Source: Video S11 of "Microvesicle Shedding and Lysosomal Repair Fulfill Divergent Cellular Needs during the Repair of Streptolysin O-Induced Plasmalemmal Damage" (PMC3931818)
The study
The authors expose cultured human cells to streptolysin O (SLO), a bacterial toxin that forms pores in the plasma membrane, and film how living cells respond to the damage. They compare two cell lines, HEK 293 and SH-SY5Y neuroblastoma.

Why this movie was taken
It shows a field of SH-SY5Y cells, which spread on glass with multiple attached protrusions; a companion movie shows HEK 293 cells. The cells transiently express annexin A1-YFP (yellow), so brightness differs between cells. Annexin A1 is a calcium-sensitive protein: it is cytoplasmic at low calcium and binds the plasma membrane when intracellular calcium rises; the authors use its permanent translocation as their read-out of lysis. SLO, pre-activated with DTT, was added in calcium-containing buffer at 25°C. Single panel, laser scanning confocal, 63x oil lens. The movie spans 938 s; about 150 of the 360 frames are distinct, so roughly 6 s per distinct frame. No clock or scale bar is visible in the frames checked.

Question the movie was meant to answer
What happens to the shape of SH-SY5Y cells and to the distribution of annexin A1 after SLO is added, and does this differ between cells or parts of cells?

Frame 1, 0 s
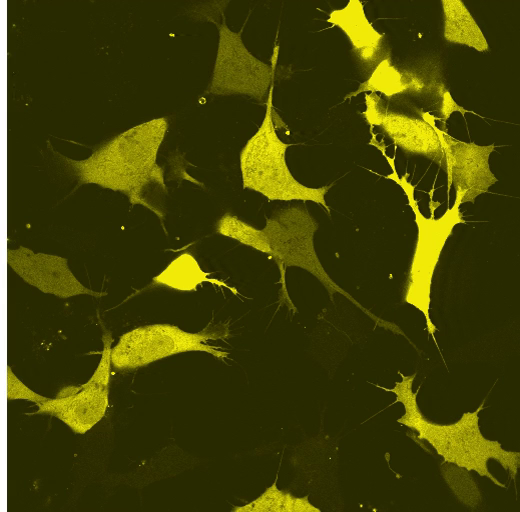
These SH-SY5Y neuroblastoma cells are at rest, with intact membranes and low calcium. Annexin A1-YFP fills cell bodies and processes diffusely, and no continuous bright rim marks the plasma membrane. Small dark spots in several cells are probably organelles that exclude the protein, and nuclei are faintly outlined in a few. The cells are well spread, with tapering or branched processes and fine filopodia anchoring them to the glass and to neighbours; concave edges between attachments suggest cortical tension held by adhesion. Brightness reflects uneven transient expression, not calcium, and in the brightest cells saturation could hide an early shift of annexin.

Normally, pumps hold cytosolic calcium near 100 nM against millimolar calcium outside. SLO binds membrane cholesterol and assembles into large pores, through which calcium enters and cytosol can leak. In other cells, modest calcium entry drives repair, including shedding of damaged membrane and annexin-assisted sealing, whereas sustained entry overwhelms it. Annexin A1 needs relatively high calcium to bind acidic phospholipids, so its move to membrane reports substantial influx: reversible if the cell reseals, permanent if it lyses. The experiment asks whether cells, or a thin process and its cell body, differ in that outcome, since a process has much membrane for little cytoplasm.

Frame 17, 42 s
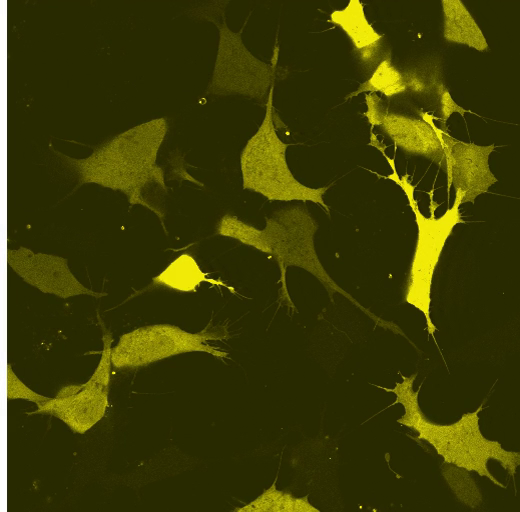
The cells still hold calcium too low for annexin A1 to bind the membrane: the protein stays diffuse in bodies and processes alike, with no sustained rim or patches, and no cell blebs, swells or retracts. Thin processes, which might be expected to respond first, keep their filopodia and attachments, so cortex and adhesions appear intact.

Annexin A1-YFP dims gradually in nearly every unsaturated cell, whatever its expression level. Leakage through SLO pores would probably differ between cells and follow calcium entry, so bleaching or a slight focus drift is likelier; the nuclear outline also fades in a lower cell without any membrane signal appearing.

The quiet does not show that toxin is absent. SLO must reach the cells, bind cholesterol and assemble before it conducts, and early pores could admit calcium that pumps and repair keep below annexin A1's threshold. This movie has no calcium dye, so it cannot separate these possibilities.

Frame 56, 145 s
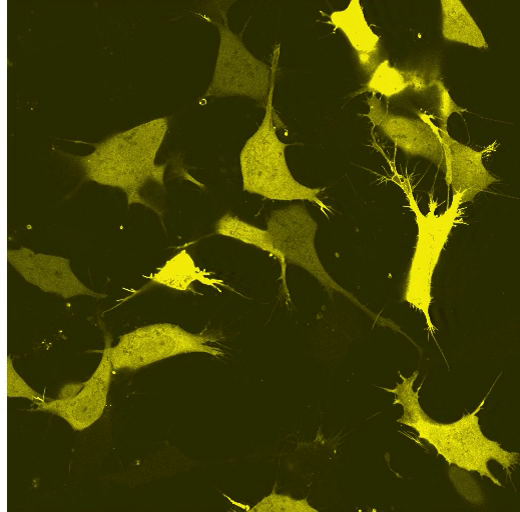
Calcium has now probably risen enough for annexin A1 to bind membrane, but in parts of cells rather than whole ones. Between 100 and 105 s a process of the cell at the lower edge brightens abruptly, and by 126-145 s so do tips and filopodia of several other cells, while most bodies stay diffuse. Thin processes have much membrane, hence many possible pores, for little cytoplasm to buffer calcium, which probably explains their lead.

The compact, highly expressing cell becomes spiky and its body mottled by 145 s; the tall forked cell's branches thin to bristling strands. Annexin-coated filopodia or retraction fibres could explain this. A polygonal neighbour's margin brightens by 126 s, then mostly fades except at one corner, suggesting local reversal, perhaps by repair. Other cells, such as the spindle-shaped one at the left edge, barely respond.

Many bodies brighten again and nuclear outlines return, so focus drift explains the earlier dimming better than bleaching; drift alone would not select particular tips.

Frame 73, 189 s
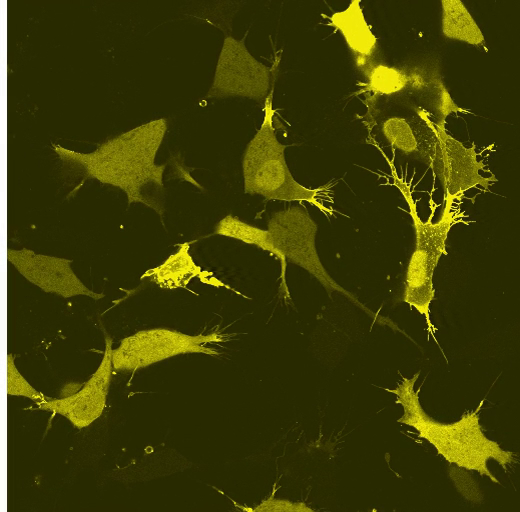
Calcium has probably now passed annexin A1's threshold throughout the bodies of some cells. In the forked cell, free annexin starts to clear from the body next to the branches at about 150 s and is depleted through most of it by 168 s, while the branches stay bright and bright puncta gather over the body. By 168 s the neighbour beside its branches has cleared around its nucleus, and so has the flat polygonal region, which shows no nucleus of its own and may be part of that neighbour. The compact cell's cytoplasm breaks into coarse puncta and its process into a beaded chain. The teardrop-shaped cell begins to clear at 168 s as its neck brightens, its foot having brightened earlier.

Clearing cytoplasm exposes bright nuclei: the fusion, about 65 kDa, probably crosses nuclear pores slowly, and the nuclear interior offers little membrane to bind. Leakage through SLO pores may contribute, but the labelled processes and puncta favour capture by membrane.

The polygonal region's earlier local reversal, if repair, did not hold. The triangular cell's process lights up from about 168 s and is dimmer again by 189 s while its body stays diffuse. The spindle-shaped left-edge cell and others remain diffuse, so timing clearly differs, and bright expression alone does not predict response.

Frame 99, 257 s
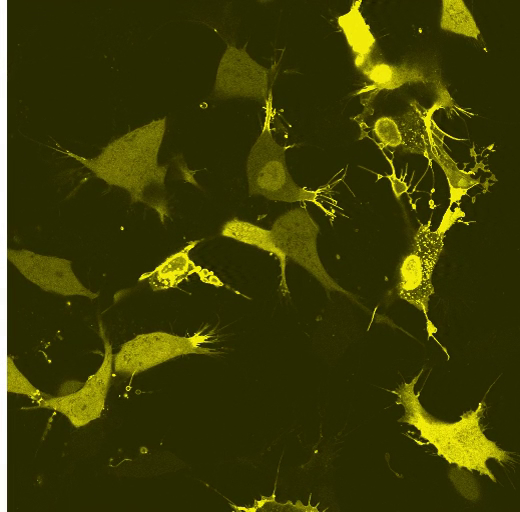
Annexin A1 stays membrane-bound in the most damaged cells, which fits sustained calcium entry and probable lysis, while other cells confine the response to a process. The forked cell's body has stayed depleted for about 90 s as its puncta sharpen. The lower-edge cell, whose process was the first to respond, now clears through its body, mainly at 200-245 s, as its margin becomes a labelled rim. Bright rims around several nuclei, clearest in the neighbour beside the forked cell's branches by about 221-234 s, suggest annexin is binding the nuclear envelope, so calcium is probably high deep inside too.

The processes are failing structurally. The forked cell's left branch narrows from about 221 s to a faint strand near the body, a thin strand beads, and the polygonal region draws in to a concave edge. Calcium-driven cytoskeletal breakdown and cortical tension could explain this.

The large triangular cell behaves differently. Its process flashes a second time, strongest at 221-231 s, and fades by 244-257 s while its body stays diffuse. Calcium probably rose locally and fell again through repair and pumping, though its process thinned. The elongated cell's foot lights up similarly by 252 s, with its outcome still open.

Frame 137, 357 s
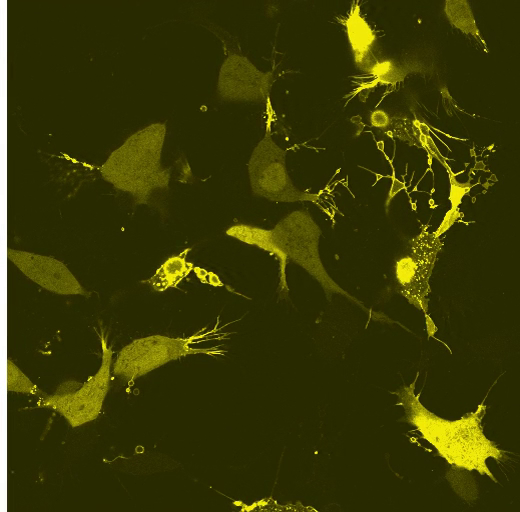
Damage is now disconnecting processes while several cell bodies stay probably intact. The triangular cell's process brightens again from about 271 s, stays labelled and beads into a strand almost cut off from its diffuse body, so the calcium recovery I proposed there did not last. The narrowed neck may limit calcium spread, sparing the body at the process's expense. The elongated cell's foot instead loses its bright core by about 284 s, leaving labelled, splayed fibres. By 342-357 s the crescent-shaped cell beside it has withdrawn a long process into a bristling tip, probably retraction fibres left on the glass.

In the forked cell and its neighbour, annexin has not returned to the cytoplasm, and the lower-edge cell's has gathered into puncta, strengthening the case for lysis. The nuclei of the forked cell and its neighbour look smaller and rounder, especially the neighbour's from about 307 s; calcium-driven condensation is plausible, though focus drift could exaggerate it. The base of the forked cell's left branch has faded from this section, by thinning or by lifting out of focus. The teardrop cell's terminal fibres bead late, by 357 s. The cell cut by the left edge, next to the crescent-shaped one, begins to show its nucleus as its cytoplasm dims.

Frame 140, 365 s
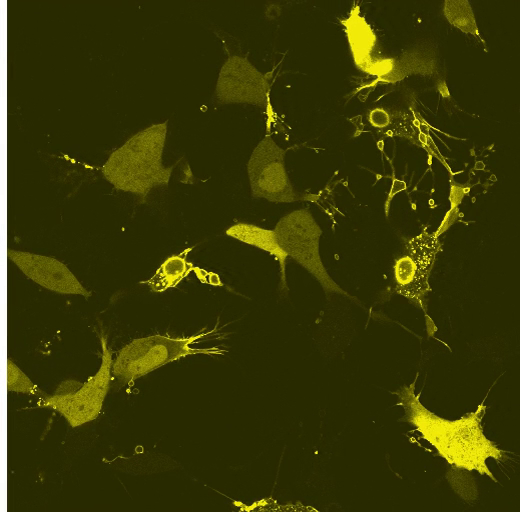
Calcium has probably now risen through the body of the elongated cell, whose response had been confined to its splayed foot. Annexin was already thinner next to the foot at 357 s. By 365 s the cytoplasm is dimmer throughout, its oval nucleus stands out, and the upper margin and foot fibres are labelled, which resembles the start of the body-wide translocation seen earlier. Focus has moved up slightly, since fibres on the glass fade, so whether this clearing persists is still open. The crescent-shaped cell touching it keeps diffuse annexin. The nucleus of the upper-right corner cell also begins to stand out, a possible early sign of clearing there.

The higher plane also cuts through the nuclei of the forked cell and its neighbour, which now appear as bright rims around depleted interiors. Annexin has therefore probably bound the envelope, perhaps from inside as well. The teardrop cell's nucleus stays filled and rimless, so this is not just optical. Swellings on the forked cell's damaged branches likewise show as membrane-lined, annexin-poor vesicles. The nuclear shrinkage I suggested earlier is now doubtful, given this focus shift.

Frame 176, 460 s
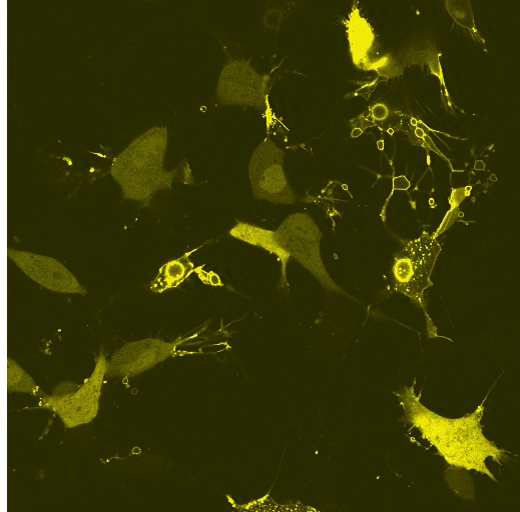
The elongated cell has probably brought much of its body calcium back down, so the clearing I described at 365 s was largely reversible and not lysis. Its cytoplasm is most depleted at about 390-440 s, when the rear holds only a third of the nuclear signal. By 460 s annexin is nearly even between nucleus and foot end, although still thinner toward the rear, and the margin is unlabelled while the foot's fibres remain brightly lined. Repair and pumping could restore the body if the thinned foot now admits less calcium, although focus affects the contrast.

The triangular cell likewise keeps a diffuse body, which has drawn inward from beaded fragments of its process, so the process looks effectively sacrificed. Beneath the brightest upper cell, a neighbour's foot brightens from about 370 s, then narrows to a labelled strand without body-wide clearing.

Recovery is not universal. The upper-right corner cell's cytoplasm keeps clearing around its nucleus and its margin becomes labelled from about 420 s, suggesting sustained high calcium. The forked cell and its neighbour keep annexin-lined nuclei and puncta, supporting permanent lysis.

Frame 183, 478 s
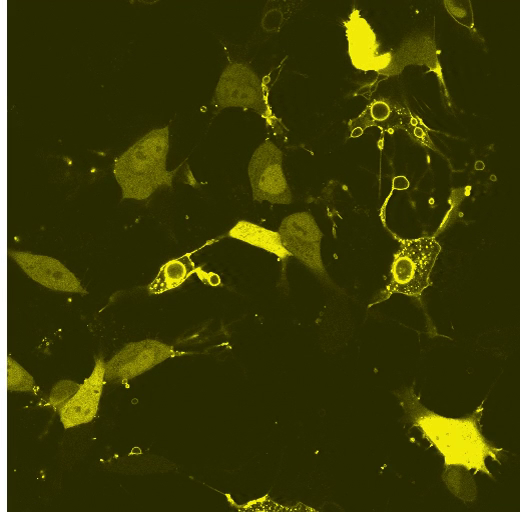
The cells hold their existing fates over this interval, with no new body-wide translocation. Most of the change is a rise in focal plane: fibres on the glass fade while nuclei and nucleoli sharpen in several diffuse cells; a field-wide step in brightness at 478 s is probably optical too. That plane strengthens the case for the elongated cell's recovery. Annexin A1 stays nearly level between its nucleus and foot end, with an unlabelled margin, in a high section, as at 365 s when that end looked depleted, so focus alone probably did not produce the earlier clearing. Calcium there is probably back below annexin's threshold.

The forked cell's left branch appears as a continuous annexin-coated thread arching from its hollow swelling to the body. Part of it probably runs above the glass, which explains why lower sections missed it, and membrane still joins the two. Complete annexin rings around this cell's nucleus and its neighbour's, with puncta persisting, still fit lysis. The upper-right corner cell keeps its labelled margin and depleted cytoplasm, suggesting that its calcium remains high.

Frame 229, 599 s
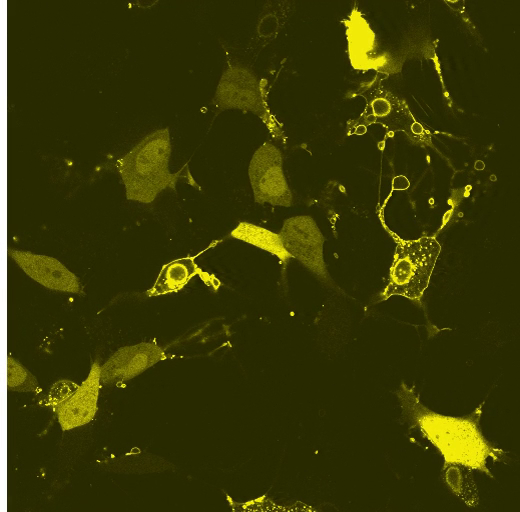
Two previously spared small cells now probably pass the calcium threshold for annexin A1, showing how widely onset varies: they respond about 500 s in, against about 150 s in the forked cell. The dim, rounded cell tucked against the crescent-shaped cell develops a rim by about 499 s that is stronger by 518 s. Puncta then gather inside it by about 536-560 s, and they persist at 599 s. This order, surface before interior, fits calcium entering through the plasma membrane. The dim cell beneath the brightest lower cell follows: by about 515 s its margin is labelled and its cytoplasm already cleared around a filled nucleus, then puncta and, from about 554 s, a nuclear ring emerge. Their touching neighbours stay largely diffuse, so focus alone cannot explain this, and damage does not obviously spread by contact.

The upper-right corner cell, cleared earlier, gains its nuclear ring only by about 554 s, so envelope binding again follows clearing. The forked cell and its neighbour keep their bound annexin, strengthening the case for lysis. The elongated cell's nucleus stands out again, but it shows no comparable rim, so a relapse remains uncertain.

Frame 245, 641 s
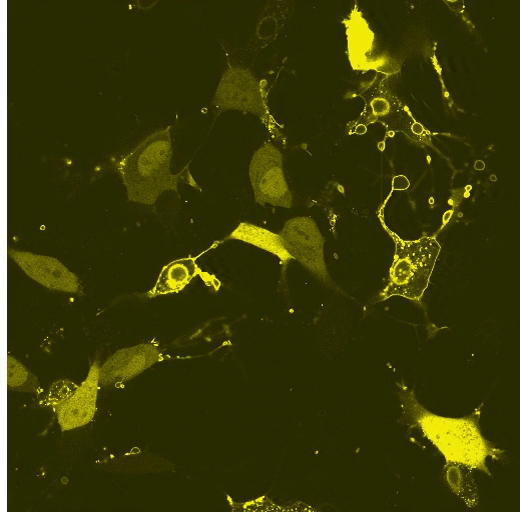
Calcium has probably now crossed annexin A1's threshold through much of the triangular cell's body, which had been spared after its long process beaded and was lost. Its cytoplasm dims relative to the nucleus, the nuclear excess rising from about a third at 599 s to twofold by 641 s, while the nucleus keeps its signal. By 641 s parts of its upper margin are labelled, as are specks where the lost process joined. The faint rounded lobe against its lower edge is probably a dim neighbour, since a similar dim body lay there from the start. The nearby teardrop-shaped cell and the crescent-shaped cell change little, so bleaching or focus alone is unlikely to explain the clearing. Without cytoplasmic puncta or a nuclear ring, this looks like an early stage that could still reverse.

The teardrop-shaped cell, cleared from 168 s, still has a filled, rimless nucleus and about three-fifths as much annexin in the cytoplasm, so it resembles a partly recovered cell rather than a lysed one. The forked and two recently damaged small cells keep their bound annexin, consistent with lysis. The elongated cell draws in slightly beside its foot but still lacks a continuous rim, leaving its relapse unresolved.

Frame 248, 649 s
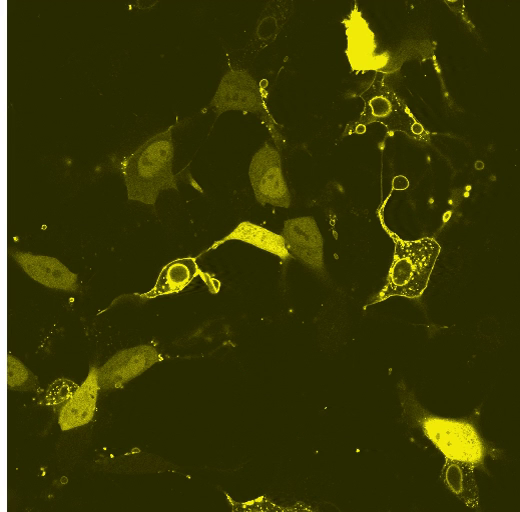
No cell clearly changes fate over these 8 s. The section has mainly moved upward: fibres on the glass fade while nuclei and nucleoli sharpen in several diffuse cells, so the apparent loss of the brightest lower cell's foot is not retraction.

The higher plane helps show which compartments still hold free annexin A1. The neighbour whose process thinned beneath the brightest upper cell keeps a diffuse body, supporting damage confined to the process. In the forked cell, annexin instead outlines a depleted nucleus, the cell margin and scattered puncta, consistent with sustained high calcium and lysis. Rounded, annexin-lined swellings on its branch, and on the teardrop-shaped cell's beaded neck alongside the pale four-cornered cell above it, are probably blebs or vesiculated membrane raised above the glass.

The triangular cell's cytoplasm remains at less than half its nuclear signal, but it has no continuous rim, cytoplasmic puncta or nuclear ring, so its clearing could still reverse.

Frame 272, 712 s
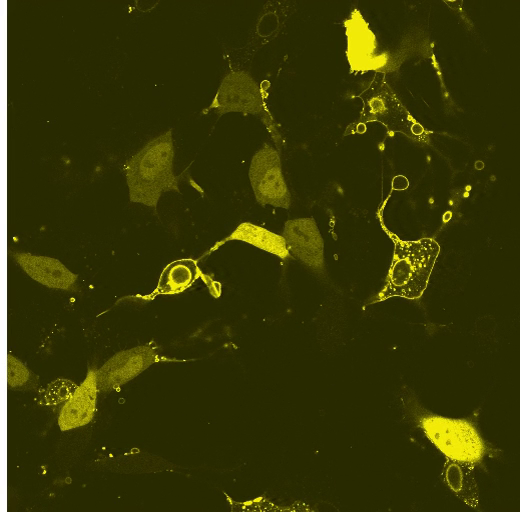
The triangular cell has probably lowered its body calcium, so the clearing seen at 641-649 s looks partly reversible. Its cytoplasm rises from under half of the nuclear signal at 649 s to about two-thirds at 712 s. The teardrop-shaped cell's nuclear contrast hardly changes over the same period, so a slight drop in focus is probably not the whole explanation. At 686-694 s the corner beside the small fan-shaped foot lights up; only a speck remains at about 702 s and the patch is gone by 712 s. This fits a brief local influx that was sealed or pumped away, without renewed clearing of the body.

The pale four-cornered cell above the teardrop-shaped cell now responds for the first time. Annexin brightens at its outer corner, on the side away from the teardrop's beaded neck, from about 686 s to 712 s while the body stays diffuse, suggesting a new local lesion, with its outcome open.

The forked cell's neighbour shows a shrinking nuclear ring, which could be condensation or a section nearer the nuclear edge. Its annexin stays membrane-bound, consistent with lysis.

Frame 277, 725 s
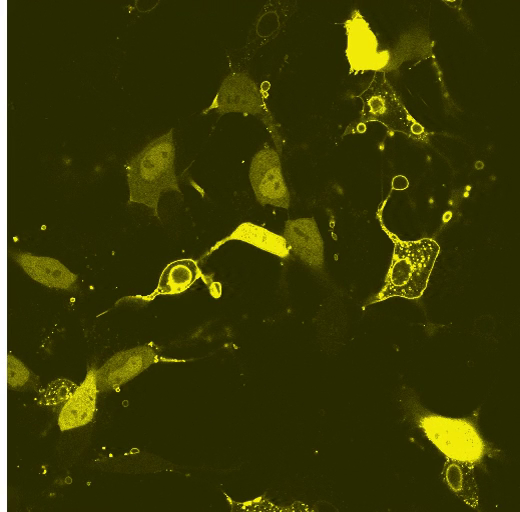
The triangular cell probably has calcium near annexin A1's threshold again. By 725 s its cytoplasm has dropped from about two-thirds to under half of the nuclear signal, and its lower margin carries a thin label not seen at 712 s. New or reopened lesions could explain this, so the partial recovery at 712 s may have been temporary. It has no cytoplasmic puncta or nuclear ring, and the change is one frame old. The whole field also brightens at 725 s, which could reveal a faint line but would not by itself change the ratio.

The dim neighbour of the brightest upper cell also gains a labelled line along its lower edge by 725 s while its body stays diffuse, suggesting fresh local influx, or a membrane fold entering focus. The pale four-cornered cell's corner stays bright without body-wide clearing, so that response remains confined.

The forked cell's nuclear ring widens in a higher section at 717 s and narrows again by 725 s, showing that section height changes apparent nuclear size; this further weakens the condensation reading for it and its neighbour. Both keep bound annexin, consistent with lysis.

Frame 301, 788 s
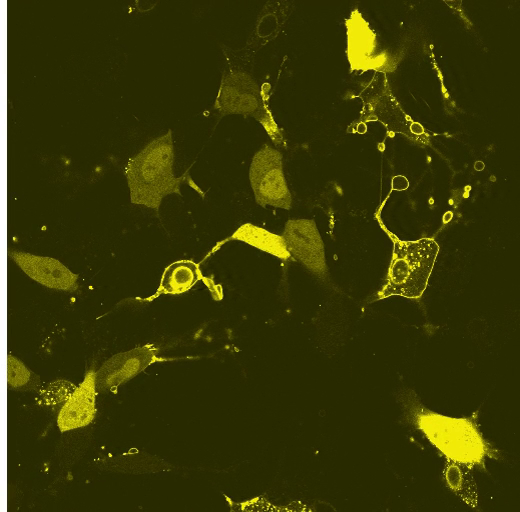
The elongated cell clearly relapses. From 736 s its cytoplasm darkens beside the foot, and by about 749 s it is depleted through the body around a filled nucleus while the foot-end margin and the remaining process brighten; it is only partly refilled at 788 s. Renewed calcium entry through the damaged foot could explain this order. It still lacks a complete rim or nuclear ring, so the outcome is open.

The pale four-cornered cell is also losing free annexin A1 to membrane. A second corner, next to the teardrop-shaped cell's beaded neck, brightens from 736 s and holds a strong patch from about 757 s, while cytoplasm that was even with the nucleus falls to about two-thirds of it by 775-788 s. Calcium entering at that corner could explain this. Its outer corner fades to a thin labelled margin. The teardrop-shaped cell's contrast does not change, making focus alone an unlikely cause.

The triangular cell's lower-edge label has nearly gone by 736 s and its cytoplasm recovers again, so that response was brief. A lower section probably explains the vanished nuclear ring in the forked cell's neighbour, and perhaps the lost body signal beside the brightest upper cell.

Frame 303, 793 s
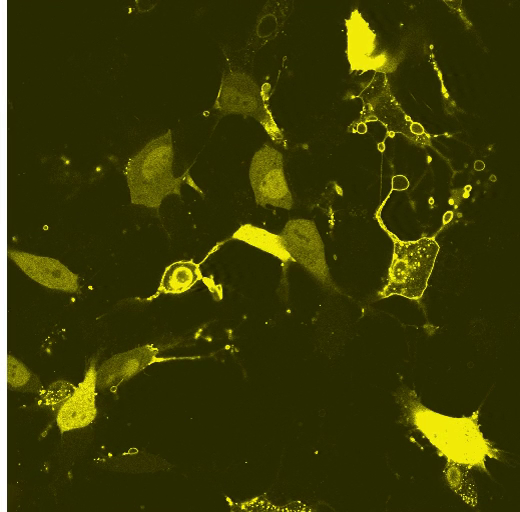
No cell clearly changes fate over these 5 s. The section has moved closer to the glass: fibres and fine connecting strands appear around several cells, and the brightest lower cell's foot comes back into view, so it has not newly spread.

This lower section shows that annexin A1 is bound deep in the forked cell. Its nuclear ring breaks up into a smaller, blurred outline crowded with puncta, probably because the plane now grazes the nucleus's underside and membrane beneath it. The cell margin and the hollow swelling on its branch stay labelled, consistent with sustained high calcium and lysis.

The pale four-cornered cell keeps a dim body and a bright corner beside the teardrop-shaped cell's neck, so calcium there has probably not recovered. The elongated cell's cytoplasm also remains depleted beside its labelled foot, but its nucleus is less distinct, as in the triangular cell. That softening is probably optical and does not indicate recovery. The crescent-shaped cell touching it still holds diffuse annexin.

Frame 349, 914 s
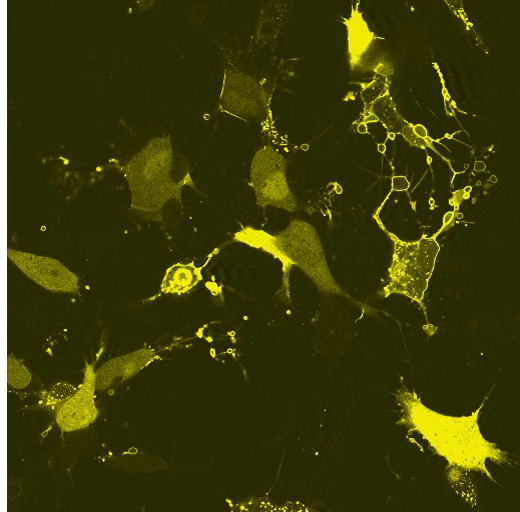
One more cell now translocates annexin A1 through its whole body. The cell cut by the left edge, beside the crescent-shaped one, has long had thinned cytoplasm around a filled nucleus. Its margin becomes labelled at about 862 s, the remaining cytoplasm clears by 875 s, and puncta appear from about 901 s. Calcium probably overcame it only some 700 s after the forked cell.

The section drops toward the glass by about 833 s and then changes little. The forked cell and its neighbour keep annexin on margins, puncta and swellings, supporting lysis. Their nuclear outlines have probably just left the plane. The forked cell's hollow swelling looks polygonal where fine fibres radiate from it, so the left branch is still tethered at its end. Adhesions and membrane threads evidently outlast loss of calcium control.

The teardrop-shaped cell's neck remnant appears as beads and small rings. The pale four-cornered cell carries annexin along two edges, the second from about 799 s, without puncta. The elongated cell's cytoplasm refills by about 812-820 s as its foot breaks into beads, suggesting a second recovery, though the falling section adds to it. The crescent-shaped and spindle-shaped cells stay diffuse.

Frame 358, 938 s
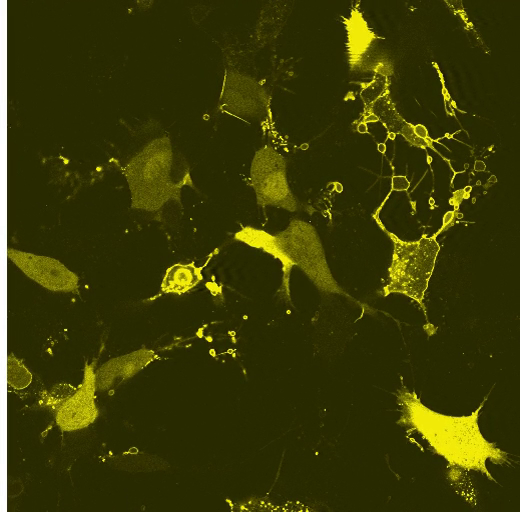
Calcium is probably now high around another nucleus: in the left-edge cell that cleared at about 862-875 s, the filled nucleus gains an annexin A1 rim by about 920 s. The rim strengthens to 938 s while the interior dims, and puncta fill the cleared cytoplasm around it. Plasma membrane, then puncta, then nuclear envelope is the order seen in the small cells too. The spindle-shaped and crescent-shaped neighbours stay diffuse, so damage remains unsynchronized even this late.

The triangular cell's thin lower-edge label, seen at 914 s, disappears by about 920 s without body-wide clearing, consistent with brief local influx or a small focus change. The teardrop-shaped cell has a bright spot on its margin from about 914 s, and by 938 s small labelled fragments lie beside it, probably membrane shed at a local lesion. The elongated cell has only patchy margin label and mostly refilled cytoplasm.

The forked cell has kept bound annexin for over 750 s, the strongest case here for lysis. Others have lost or fragmented processes while their bodies hold free annexin, so SLO's outcome differs both between cells and within them.

